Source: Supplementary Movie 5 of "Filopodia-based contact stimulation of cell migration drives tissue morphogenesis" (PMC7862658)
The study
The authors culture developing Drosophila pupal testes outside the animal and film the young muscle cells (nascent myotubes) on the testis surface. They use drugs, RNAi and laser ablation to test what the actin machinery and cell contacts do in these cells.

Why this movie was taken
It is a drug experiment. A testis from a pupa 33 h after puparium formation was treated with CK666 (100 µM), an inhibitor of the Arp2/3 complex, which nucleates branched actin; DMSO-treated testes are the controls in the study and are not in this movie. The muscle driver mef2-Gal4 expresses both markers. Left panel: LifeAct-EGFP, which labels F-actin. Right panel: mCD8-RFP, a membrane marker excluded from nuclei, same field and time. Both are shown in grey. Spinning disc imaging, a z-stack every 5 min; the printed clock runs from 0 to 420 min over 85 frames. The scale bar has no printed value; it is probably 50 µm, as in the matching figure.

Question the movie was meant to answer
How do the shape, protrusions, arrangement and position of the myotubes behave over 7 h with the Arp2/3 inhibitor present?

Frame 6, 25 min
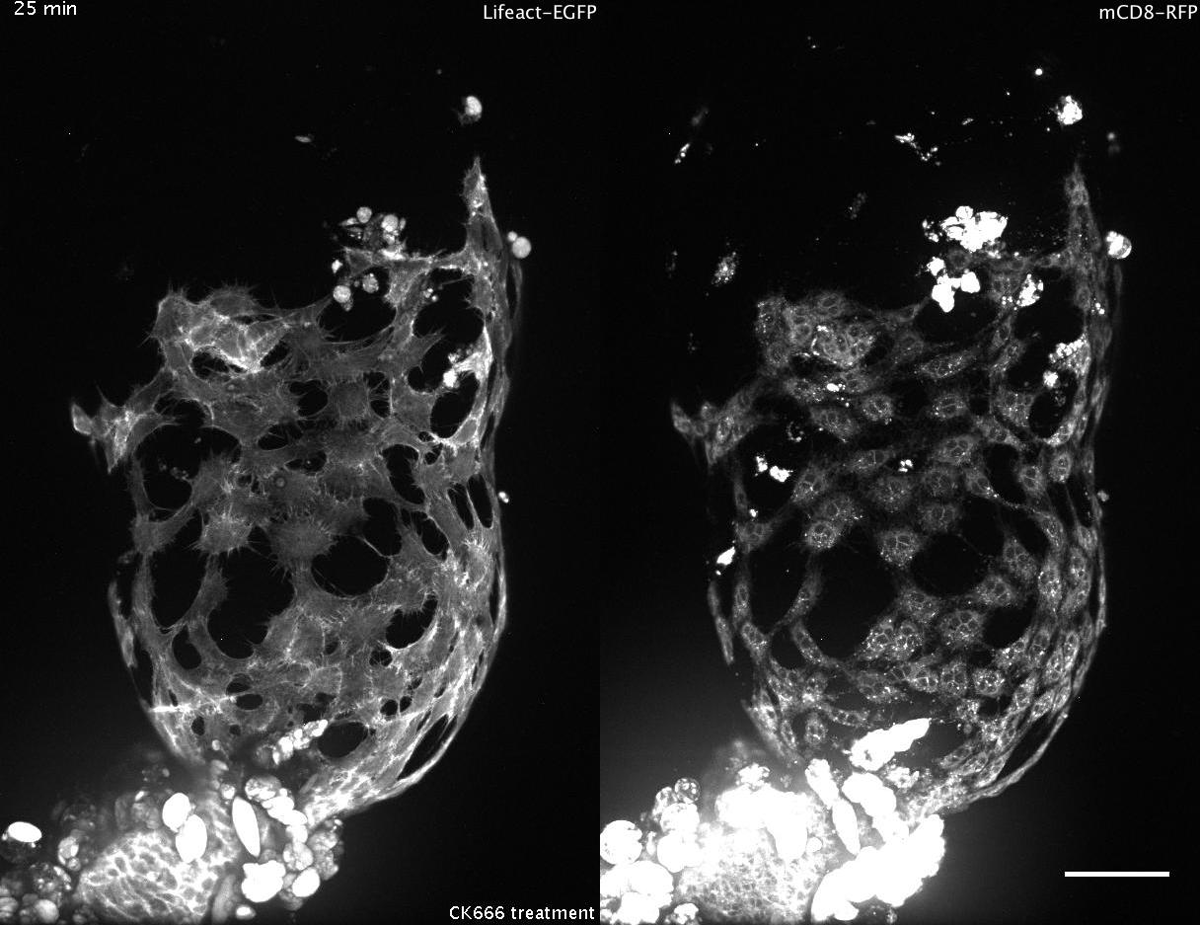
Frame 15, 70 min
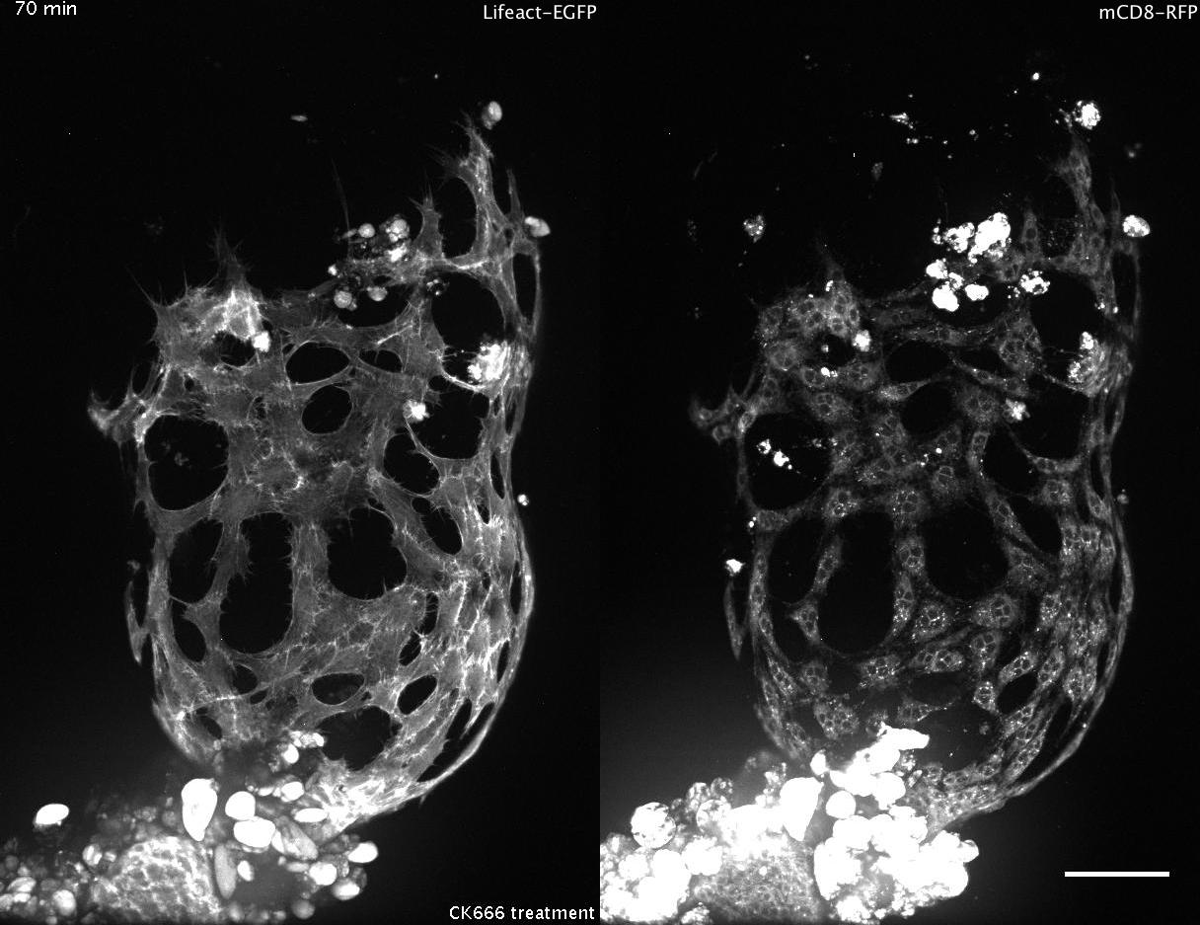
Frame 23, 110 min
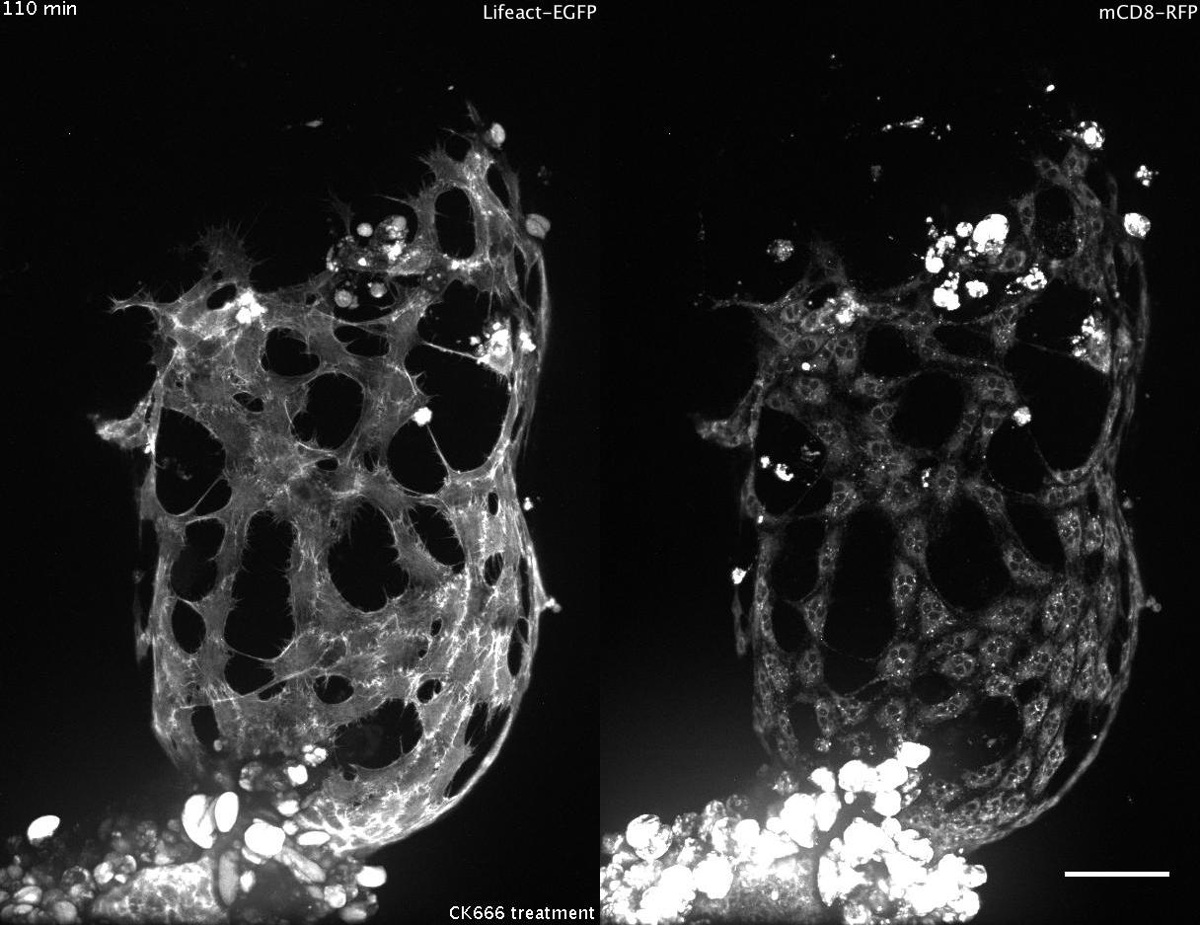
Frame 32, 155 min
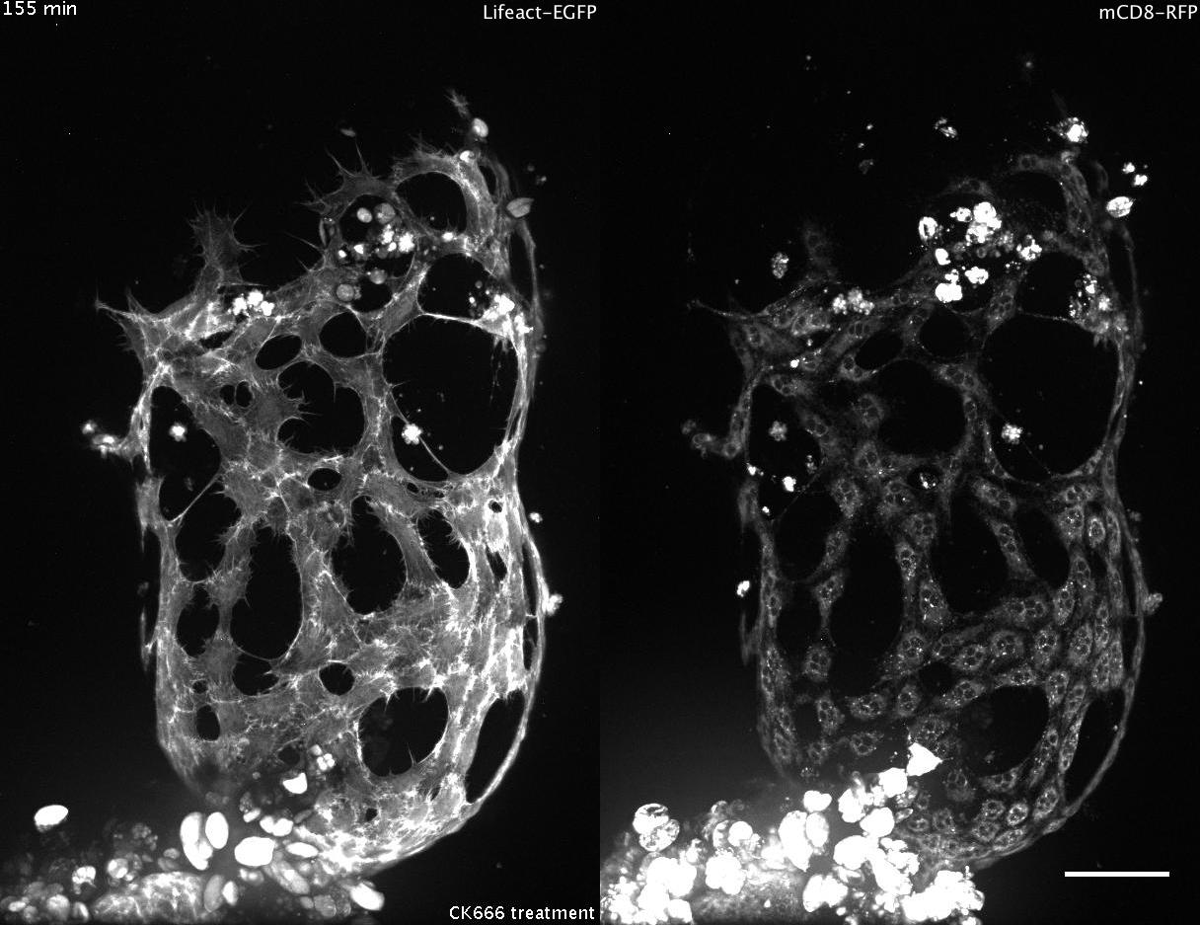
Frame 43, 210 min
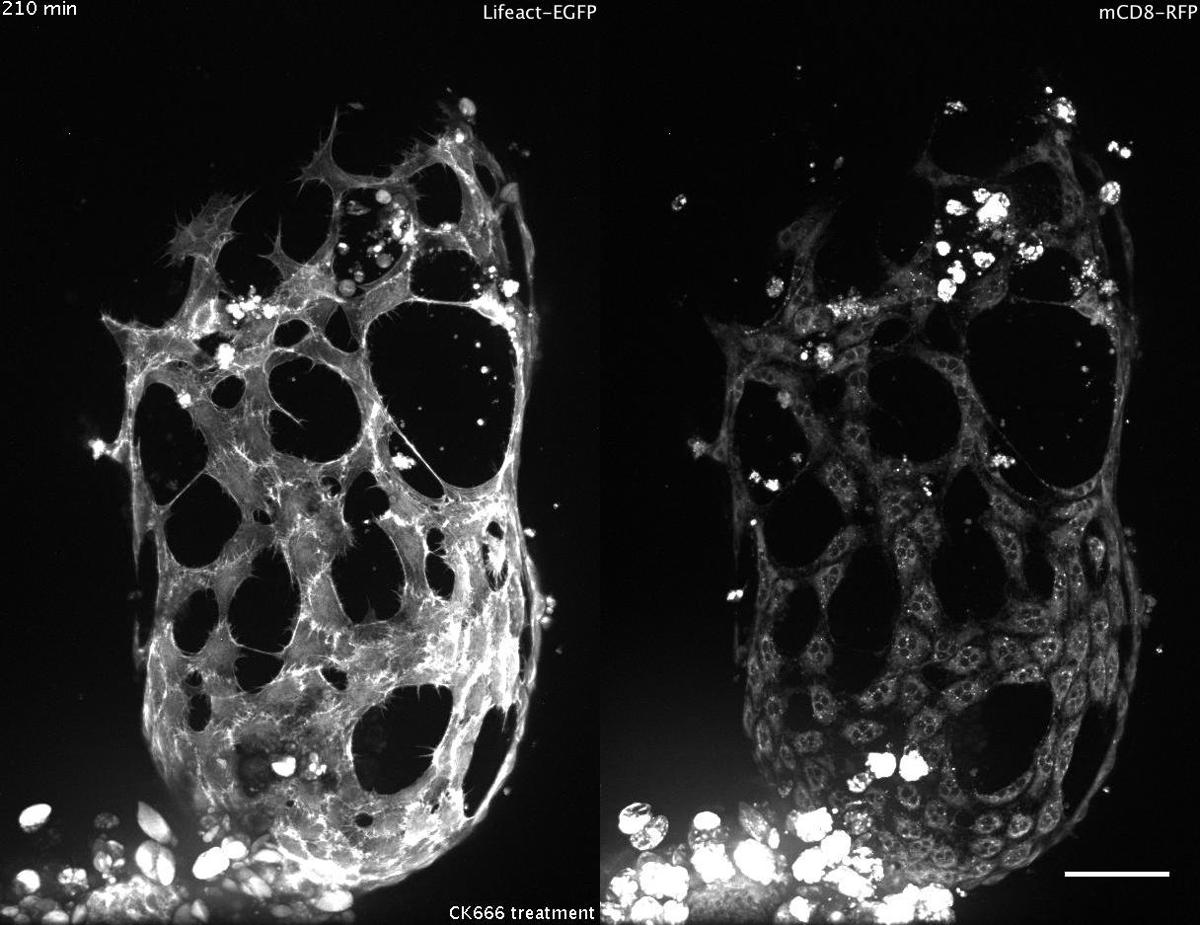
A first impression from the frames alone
Hole fate does not follow starting size: a large mid-sheet hole shrinks while an initially small central hole grows and stays open. Frames: the long mid-sheet hole is among the largest early and narrows through the second half as a spiky rim cell spreads into it. The central hole starts as a small gap near 50-70 min, widens several-fold and stays round. The largest basal hole also begins small and grows inside a region whose other gaps close. Established: gap closure depends on rim tension, protrusion, adhesion and free cell area. Inference: local pull from neighbours, or whether a rim cell has slack area, may set a threshold between opening and closing. If so, reduced Arp2/3 activity would create two states rather than a uniform closing defect.

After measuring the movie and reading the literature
Some muscle-sheet holes widen while neighbours narrow
In one fly testis treated with an Arp2/3 inhibitor, small gaps in the young muscle sheet mostly closed and large ones mostly stayed open, but among the larger gaps some grew several-fold while the two biggest mid-sheet ones shrank, and an untreated testis also shows mixed gap fates.

The cells that wrap the fly testis move as a perforated sheet. The first reader saw that, under the Arp2/3 inhibitor CK666, a large mid-sheet hole shrank while a small central one grew, and proposed that weak Arp2/3 activity creates two hole states.

What cannot be tested comes first. There is one CK666 testis, no matched full-field DMSO movie was found, and there are no force or laser-cut data. Cause is therefore open.

The examples are real. The central hole grows from 1,696 to 9,186 px between frames 15 and 85. The long mid-left hole falls from 8,702 at frame 19 to 3,516, mid-right from 6,742 at frame 43 to 4,435, and the basal hole rises from 2,605 at frame 11 to 9,651. Both colours show tissue lost in one place and gained in another. The huge right hole is partly a merger, and the basal one begins in glare.

The general statement is half right. Of 13 gaps under 1,500 px at frame 15, 11 vanish; of 8 larger ones, 2 do. Starting size thus predicts survival, and final area (rho 0.73-0.88). It does not clearly say which larger holes grow: of those 8, four grow, two shrink and two vanish, and early proportional change is only weakly tied to size (rho 0.31, p=0.17). Gap number falls while total gap area rises.

Close views show cells moving. A spiky rim cell of the central hole withdraws and small apical gaps beside it close. From frame 32 to 65 the hole gains 3,805 px while the surrounding box gains 1,175, so about two thirds of the gain is matched by neighbours. That is one hole. Around the mid-sheet holes, cells spread in from the lower rim. Area, roundness and rim brightness forecast growth poorly, so no threshold appears; position and local brightness correlate modestly in some periods.

The mixture is not tied to Arp2/3. An untreated testis keeps one growing basal hole while others close. Arp3 knockdown closes 18 of 23 tracked gaps, with the opposite size trend, which also speaks against a general size rule. Myosin-inhibited sheets open widely by eye.

The paper prints this testis with its holes, plots average gap size for other treatments and discusses cable-ringed gaps, but I found no single-gap histories. Hole growth and closure are studied in other tissues. I regard this as gap coarsening plus local rearrangement, an ordinary case with one modest lead.

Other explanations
1) Two-state opening/closing threshold created by low Arp2/3 activity (first reader): about 8%. Against: no area, circularity, solidity or rim-brightness measure strongly predicts growth over the next 40 min (absolute rho at most 0.21); wild type shows mixed fates; arp3 RNAi mainly closes. For: early proportional change is not explained by size. Slack area and rim tension, which the reader proposed, were not measured.
2) Position on the testis: about 17%. For: the mid band closes while apical, right flank and lower right open, and in frames 55-77 distance from the mid band correlates with growth (rho 0.28). Against: frame-to-end tests are not significant (absolute rho 0.06-0.31); lower left closes while lower right opens.
3) Projection, rotation or glare at the base: about 8% as main cause. It may inflate basal growth (RFP inside the hole 40 early, 11 late); it does not explain the central hole, face-on and moving about 20 px.
4) Culture shock or a CK666 off-target effect: about 7%, untestable without matched DMSO. Gap area rises early in wild-type M1 too, though that total includes space ahead of the sheet.
Local LifeAct brightness near the rim correlates with growth (rho 0.24, 0.13, 0.38 in three periods), which I cannot separate from time, position or bundling.

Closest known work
Nearest opened: the source itself, PMC7862658: same tissue, gaps ringed by cables, average gap size over time for other treatments. Left as new: single-hole fates in this one CK666 testis and the late area exchange around one hole. PMC5769643 (opened by keyword): holes in adult testis sheaths after N-cadherin, armadillo and sqh knockdown; no single-gap tracking in passages read. PMC10008632 (opened by keyword): contractility-induced hole in smooth muscle cell sheets modelled as fracture; similar idea, different system. PMC4309897 (opened, keywords gave no match; abstract only): closure of non-adherent gaps by supracellular tension. Abstract only: PMC4510701 (gap geometry governs closure), PMC12527913 (edge curvature and migration mode), PMC13478634 (how an epithelial orifice grows), PMC13469578 (persistent holes in monolayers).

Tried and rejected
Predicting 40 min growth from area, circularity, solidity or rim/near LifeAct ratio (688 non-independent hole-times): weak or nil; area rho 0.04, 0.21, 0.12 in three periods. Position alone: inconsistent. First segmentation run gave no output, replaced by a check. Totals printed in a check include the outside and were discarded for those of a check. Fate tracking in M21 was discarded: holes exceed the area cap, merge or open to the outside, so many "closed" scores are tracking failures; its negative size-change correlations (for example Y-27632 -0.95) are not used. In arp3 RNAi starting area correlates negatively with proportional change (rho -0.43, p=0.04), the opposite sign to CK666; this argues against a general size rule. Late arp3 and mef2 wild-type segmentation picks up texture. One literature search was mostly irrelevant. Nuclear density and rim cell number, suggested by the first reader, were not measured.

